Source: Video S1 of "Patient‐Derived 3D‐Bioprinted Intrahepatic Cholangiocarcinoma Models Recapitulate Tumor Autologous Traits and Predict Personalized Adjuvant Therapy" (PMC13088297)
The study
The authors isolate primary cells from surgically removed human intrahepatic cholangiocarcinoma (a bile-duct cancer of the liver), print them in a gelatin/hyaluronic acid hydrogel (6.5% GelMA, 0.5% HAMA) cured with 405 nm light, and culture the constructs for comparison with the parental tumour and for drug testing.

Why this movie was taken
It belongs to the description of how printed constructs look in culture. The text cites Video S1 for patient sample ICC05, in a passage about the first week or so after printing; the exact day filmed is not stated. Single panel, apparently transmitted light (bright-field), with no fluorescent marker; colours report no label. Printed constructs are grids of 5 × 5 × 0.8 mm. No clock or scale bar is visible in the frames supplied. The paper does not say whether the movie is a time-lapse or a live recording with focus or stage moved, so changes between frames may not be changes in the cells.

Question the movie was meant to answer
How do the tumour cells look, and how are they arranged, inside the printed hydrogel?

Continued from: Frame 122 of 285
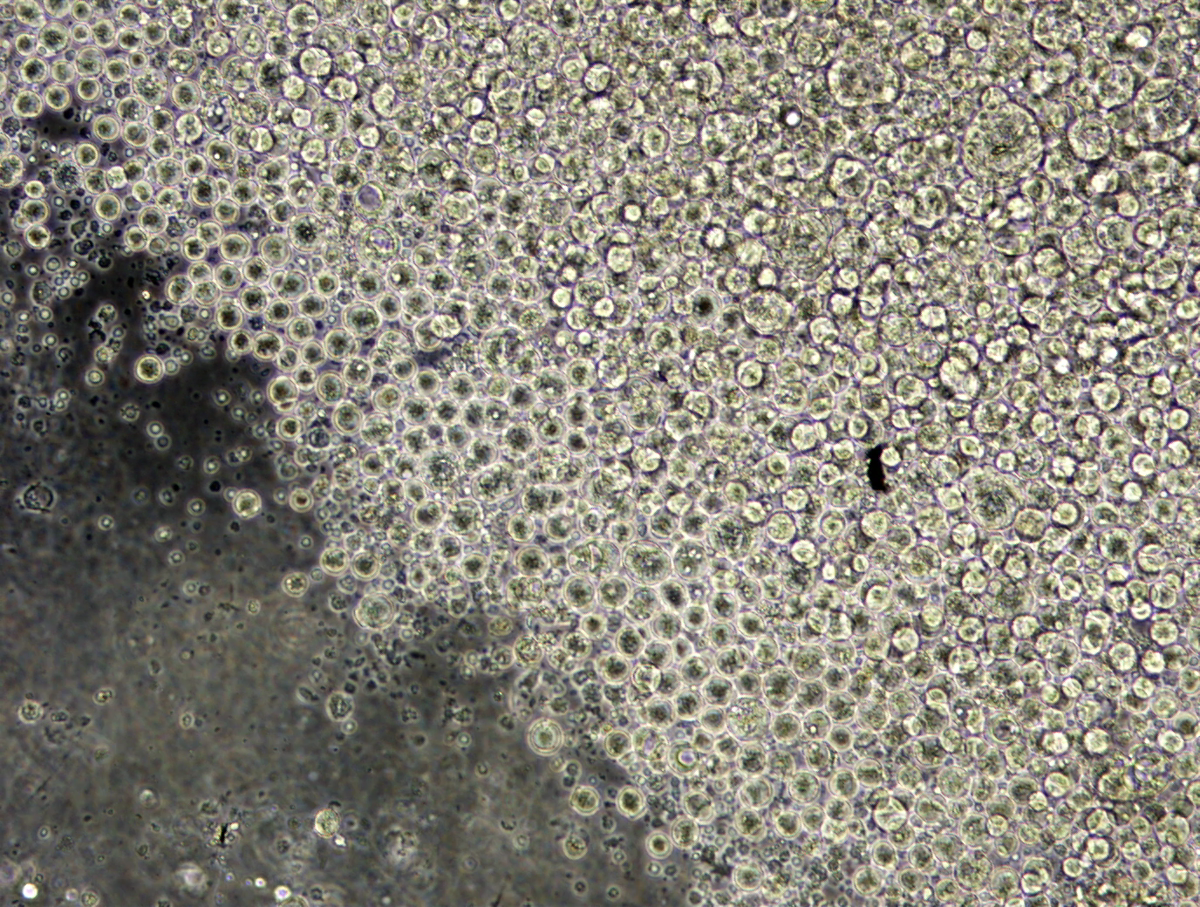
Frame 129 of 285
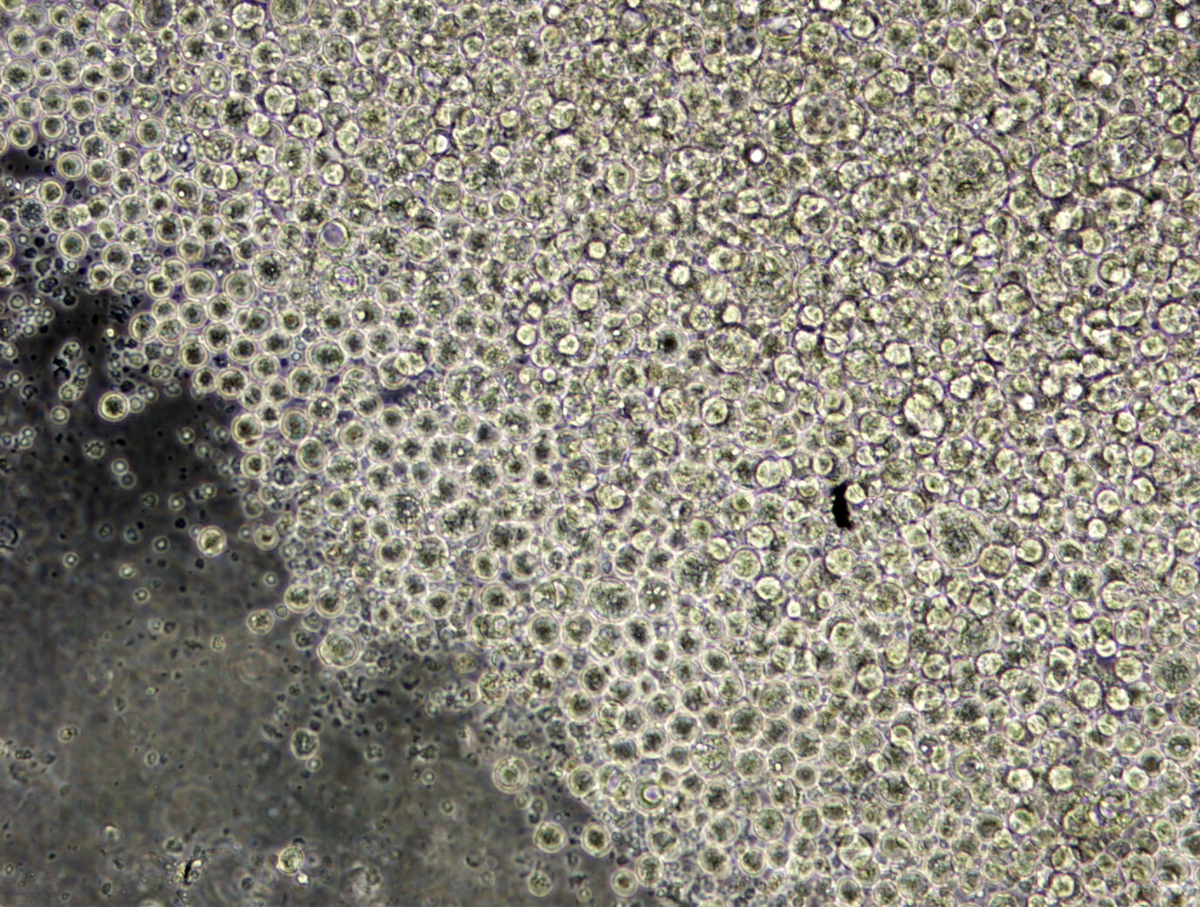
The tumour cells did nothing visible over this short interval: none divided, spread, fused or crossed the margin. They stay still, then the large granular bodies, the packed small cells and the isolated cells and specks of the sparse zone all move by the same distance in the same direction, so the stage has begun to travel again.

That shared motion is mildly informative. Even the isolated cells keep their spacing to the packed margin and do not drift or lag when the view moves, as expected if gel holds them or they rest on a surface; freely floating cells would more likely wander. Such a brief look cannot tell these apart.

At the margin, many small dark grains and tiny round bodies lie between and beyond the intact cells, probably fragments, blebs or blood cells left from tissue dissociation. One smooth body lacking its neighbours' granules could be a swollen, dying cell or a droplet; viability remains untested.

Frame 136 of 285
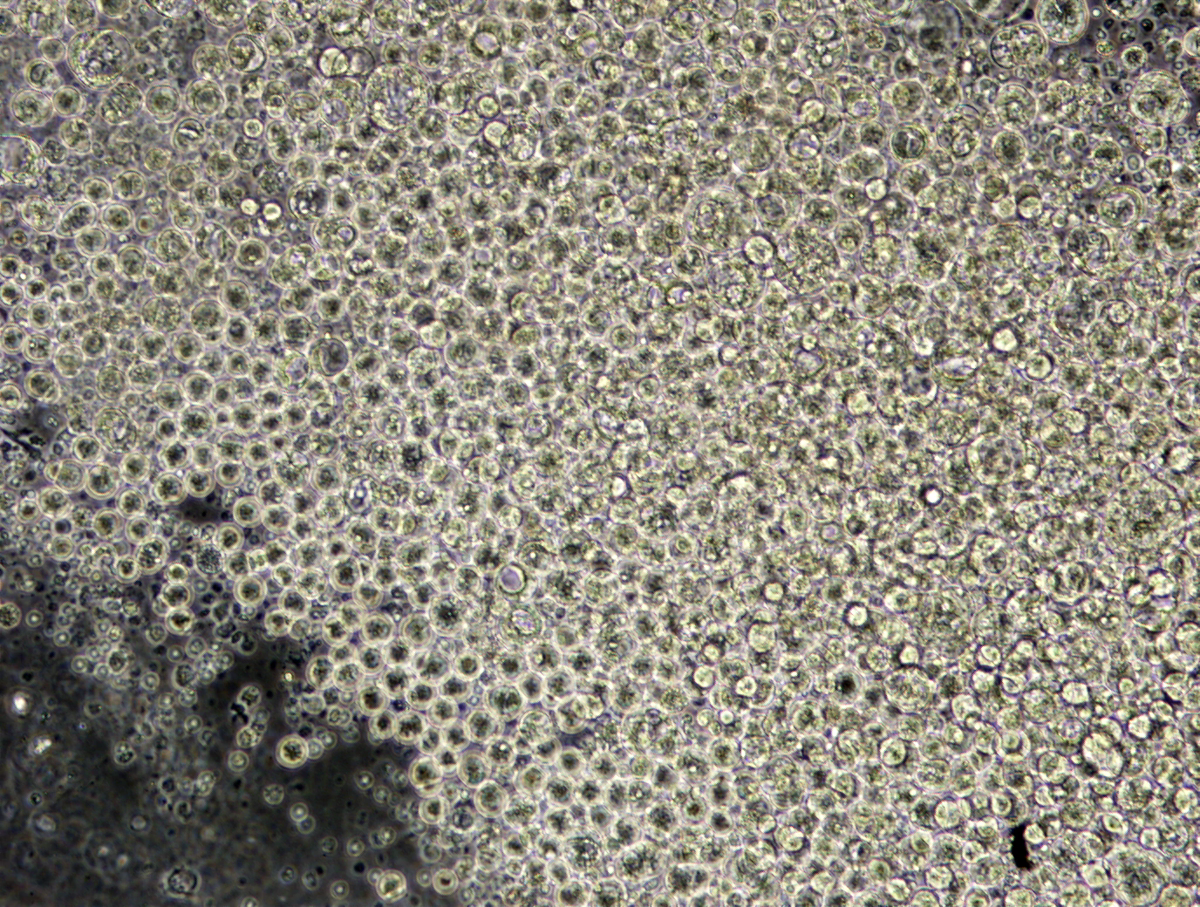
The tumour cells are still not rearranging. Packed cells, isolated cells and debris slide together without changing neighbours, and the ground now in view was already surveyed at half this scale, so the change is continued stage travel, not growth or migration.

The closer view of this margin helps explain the layering. Along it, similar-sized cells share nearly the same focus and touch as a single layer. Farther inside, outlines overlap and brightly focused cells mix with darker ones, so the layer probably thickens inward. This refines my view that most cells lie near one plane: that fits the rim better than the interior. Individual cells keep separate round outlines even where they touch. Cohesive epithelial aggregates usually compact and smooth their shared surface, so this looks more like crowding than strong adhesion, although junctions cannot be excluded.

Beside the margin, bodies much smaller than the tumour cells gather in a loose cloud. They may be blood cells, apoptotic fragments or dissociation debris. The gap at the opposite side, bordered by large round cells, is the edge of the sparse zone seen at the start of the movie.

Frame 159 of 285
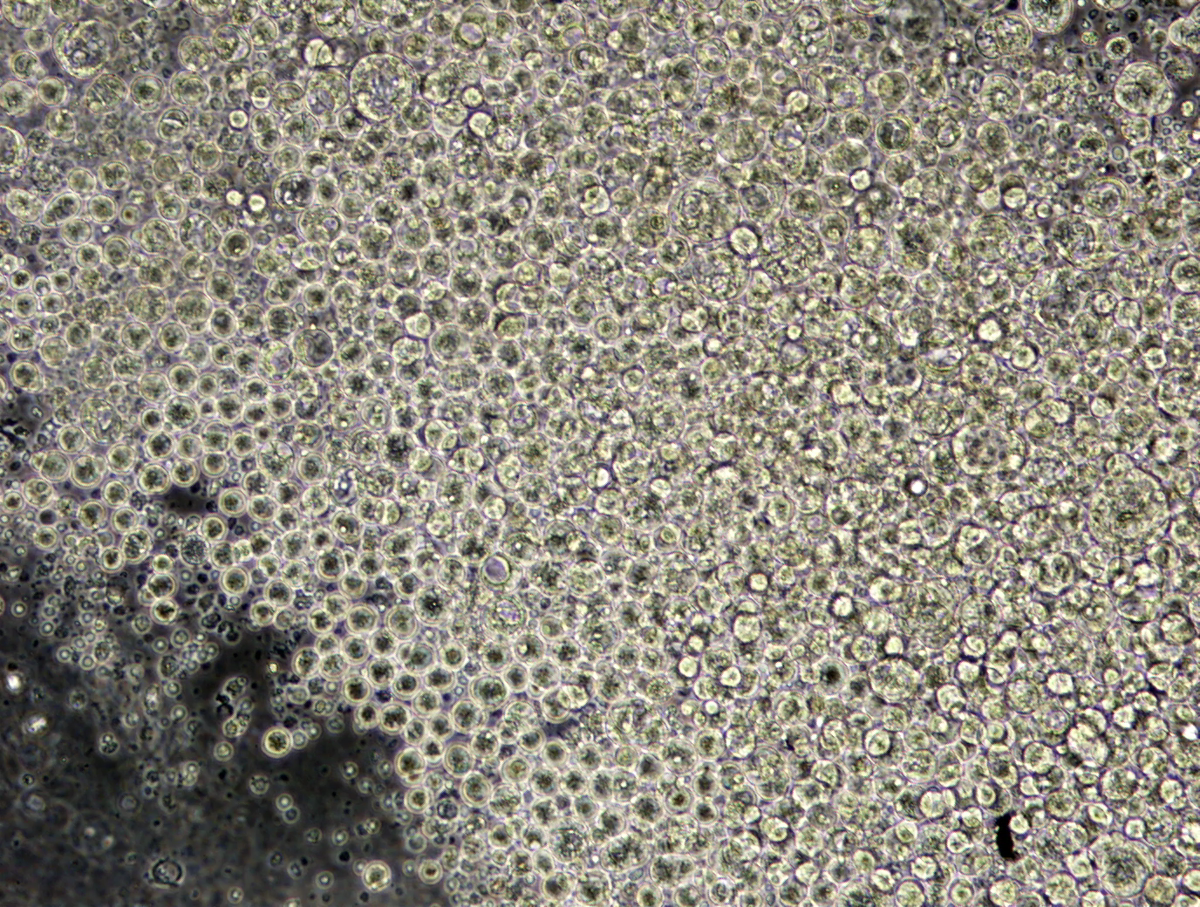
The tumour cells hold their arrangement: after a small shared shift as the stage comes to rest, packed cells, isolated cells and the tiny bodies beyond the margin keep the same neighbours, with no division, spreading or fusion. Even the smallest bodies show no obvious jitter or drift, which makes free suspension less likely, though settling on a surface would look much like being held in gel.

The steadier, slightly sharper view helps most with the large bodies in the interior. Several show one nearly smooth, round rim enclosing coarse granules or small rounded compartments, unlike the separate outlines of the crowded single cells. Cohesive cells that pull together can share such a contour, so my crowding-without-strong-adhesion reading should apply to the small cells only. The large bodies may be compact aggregates, but swollen, vacuolated cells would look similar, and neither nuclei nor internal cell borders are resolved well enough to decide.

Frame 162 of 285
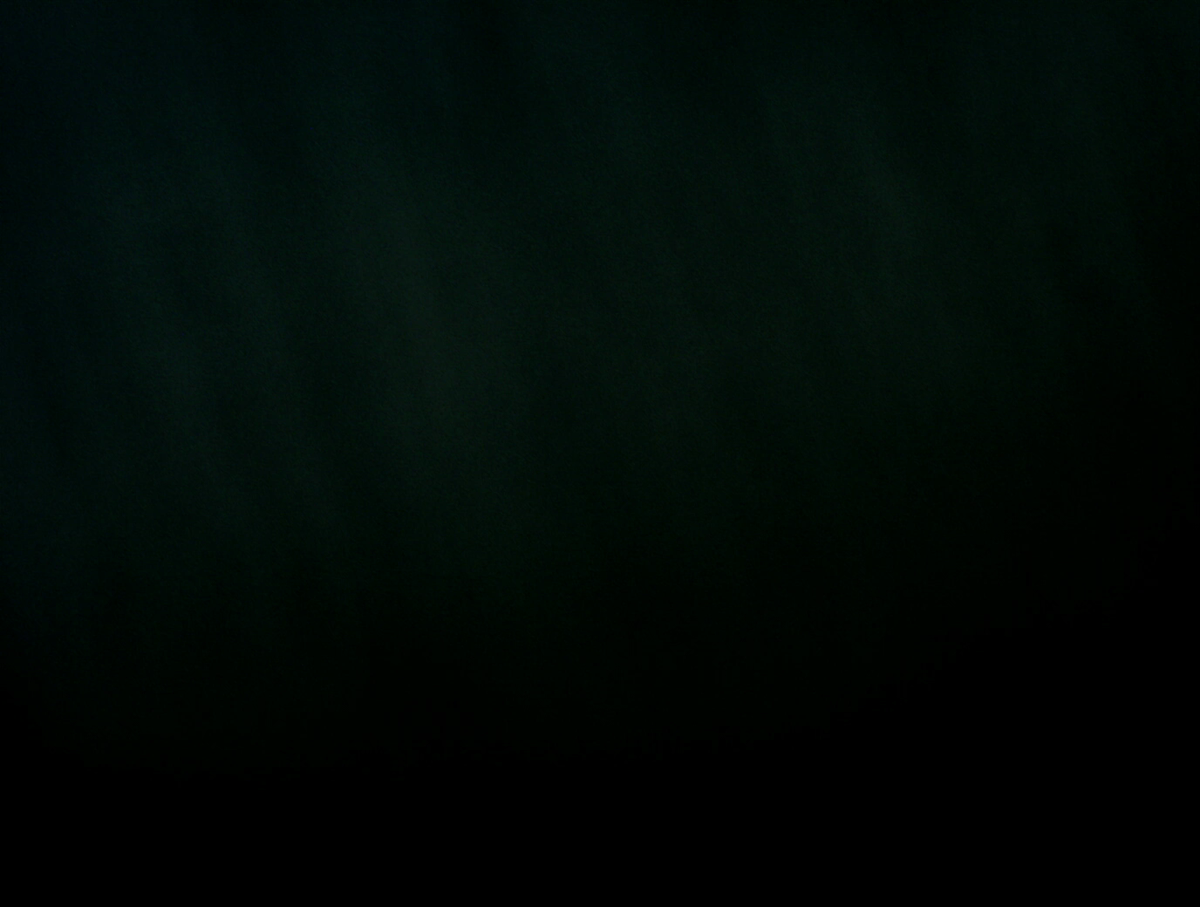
The tumour cells have left the view again, so nothing here reports on their survival, growth or contacts. Three frames earlier, packed cells, large granular bodies and the loose small bodies beyond the margin were all sharp. All vanish together into two wholly black frames, far too fast and too completely for death, detachment or gel breakdown.

A very faint glow with slanted, blurred streaks then begins to return over part of the field. This resembles the first interruption, after which the same cells came back at twice the scale, so another change of objective is the likeliest cause; the lamp, exposure or vessel wall could also be involved. With no fluorescent marker used, the faint tint is not a label signal.

If the objective is being changed, the large bodies just described may be found again, and any apparent enlargement must not be taken as growing aggregates or swelling cells.

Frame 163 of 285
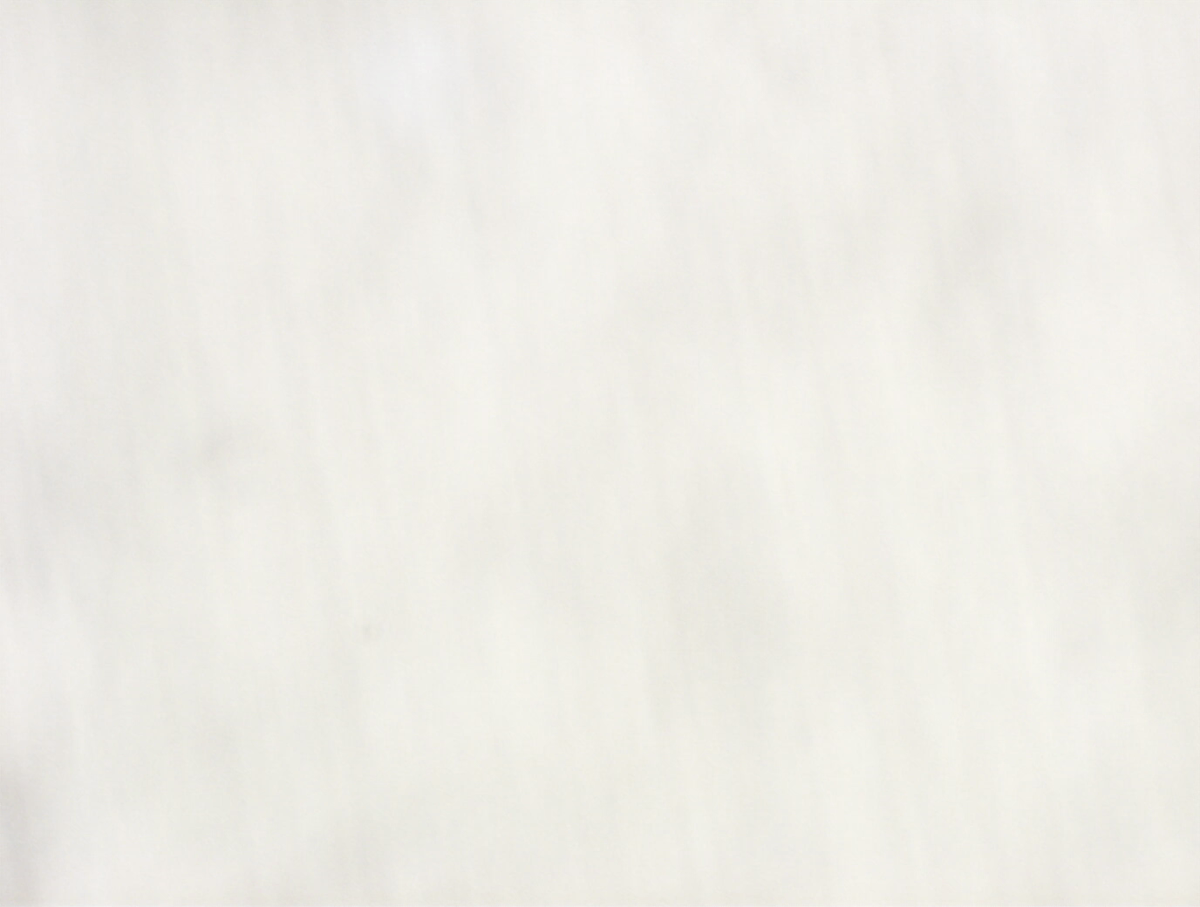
No tumour cell can be resolved yet, so this single-frame step says nothing about survival, growth or contacts. Light returns across the whole field at once, far faster than cells or hydrogel could change. That fits an objective coming into the light path, as after the first dark interval, although a lamp or exposure change is not excluded.

The bright field should not be taken for empty gel. It is close to saturated, and the first return of light showed that overexposure can hide a crowded layer. A few faint, diffuse shadows and one or two small smudges are drawn out along near-vertical streaks, so the view is probably still moving. They could be cells or aggregates blurred by travel and defocus, or gel texture, or marks on the vessel. The faint tint of the dark frame has gone with the darkness, which supports reading it as a low-light effect.

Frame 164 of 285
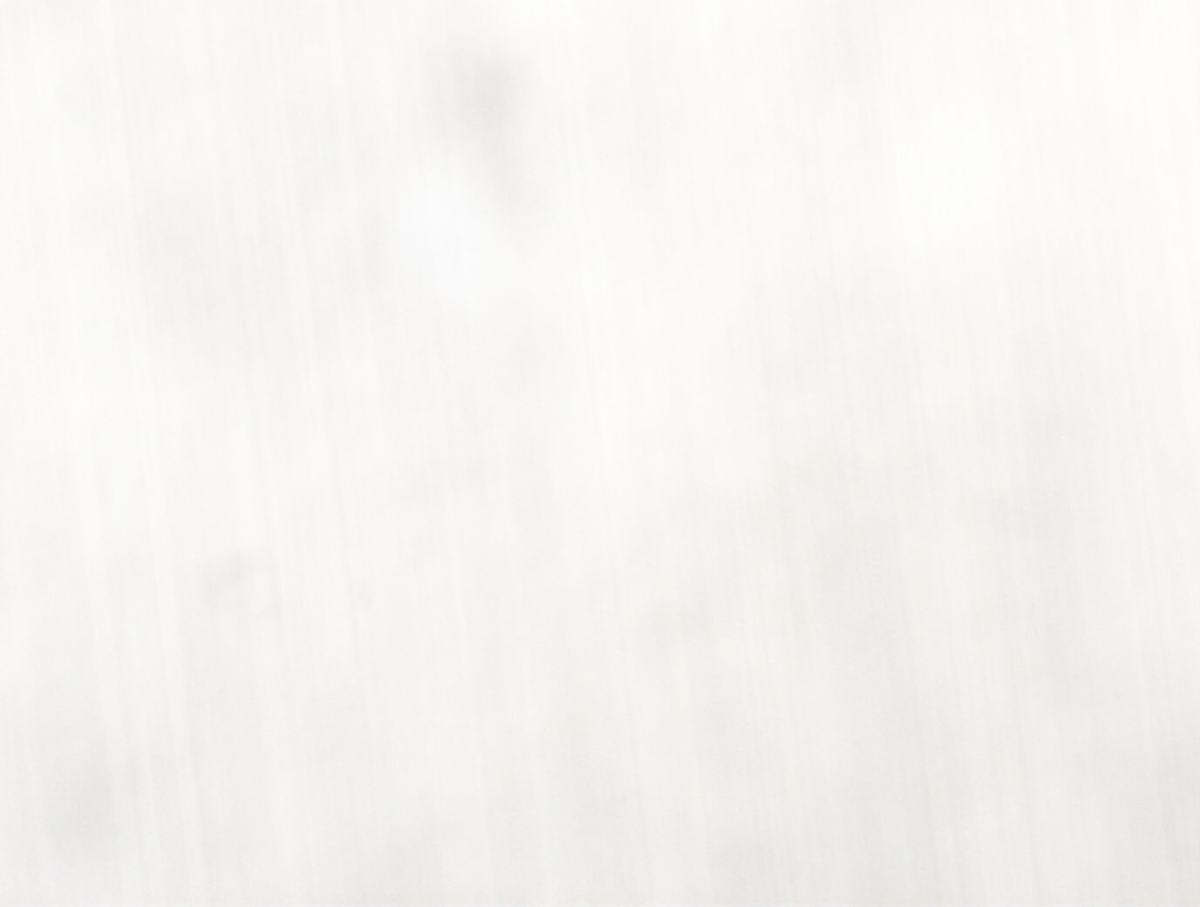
No tumour cell is resolved yet, so survival, growth and contacts still cannot be read. The field is even closer to saturation, which could hide a crowded layer as it did after the first dark interval, so this is not evidence of empty gel.

What little shows fits transport rather than cell behaviour. A faint smudge appears to shift along the streaks in one frame, while the other diffuse shadows and pale patches cannot be matched from one frame to the next, as expected if the view is travelling too far and too fast to follow. The shadows may be defocused aggregates, thicker gel or marks on the vessel or optics; their blurred edges do not distinguish these.

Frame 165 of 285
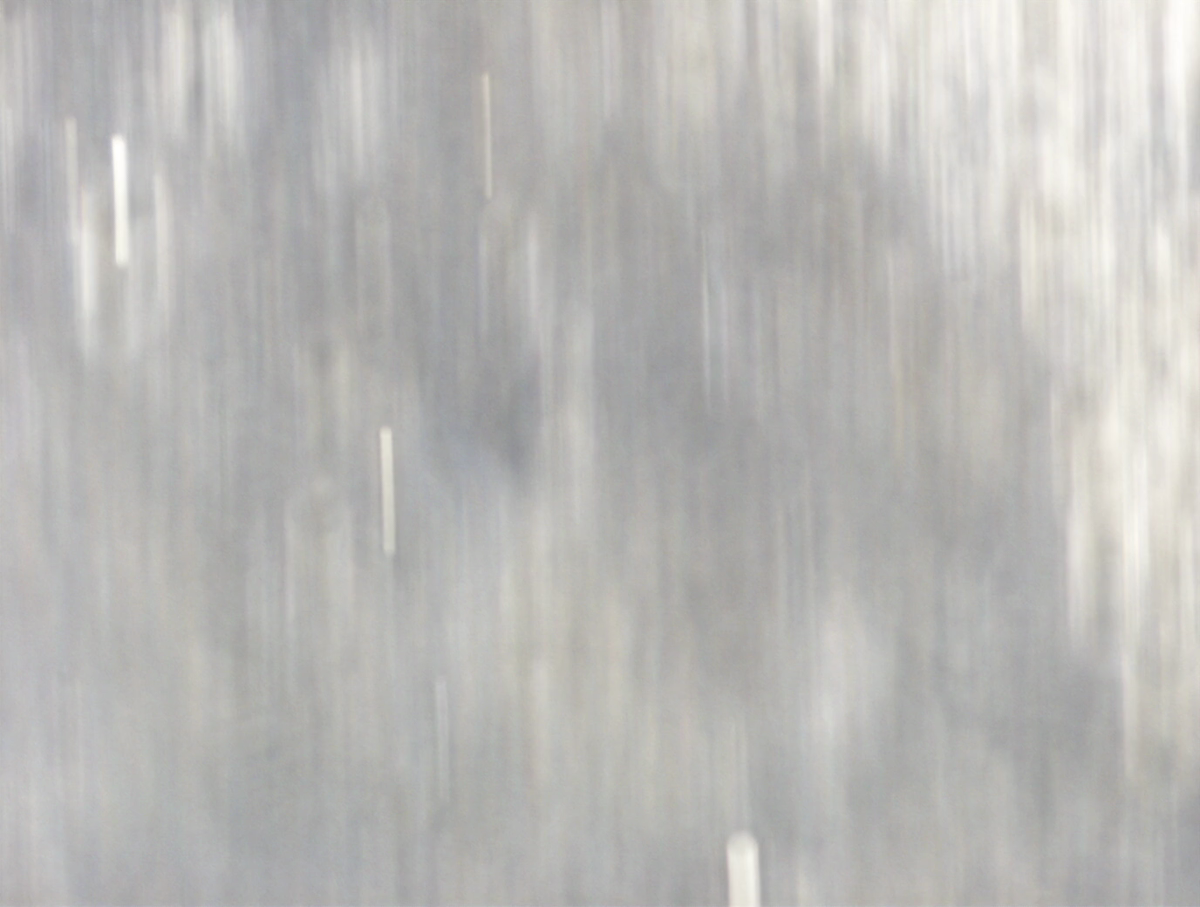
Cell-sized material is in view again, but it is moving too fast for any tumour cell to be identified, so survival, growth and contacts still cannot be read. The exposure dropped within one frame and uncovered texture across the field, supporting the earlier caution that the saturated view was not proof of empty gel.

Several small bright objects are drawn into parallel streaks of similar length, so they are sharing the stage's travel rather than migrating. They are probably compact, refractile bodies near focus: rounded cells, droplets or debris. A wider, round-ended streak suggests a larger body, perhaps an aggregate or a swollen cell. Fainter, broader streaks lie behind them, as expected if other material sits out of focus.

A greyer region meets a brighter, strongly streaked one along one flank. This may be another change in cell density or gel thickness, but the smear prevents choosing, and nothing shows whether this is a new construct.

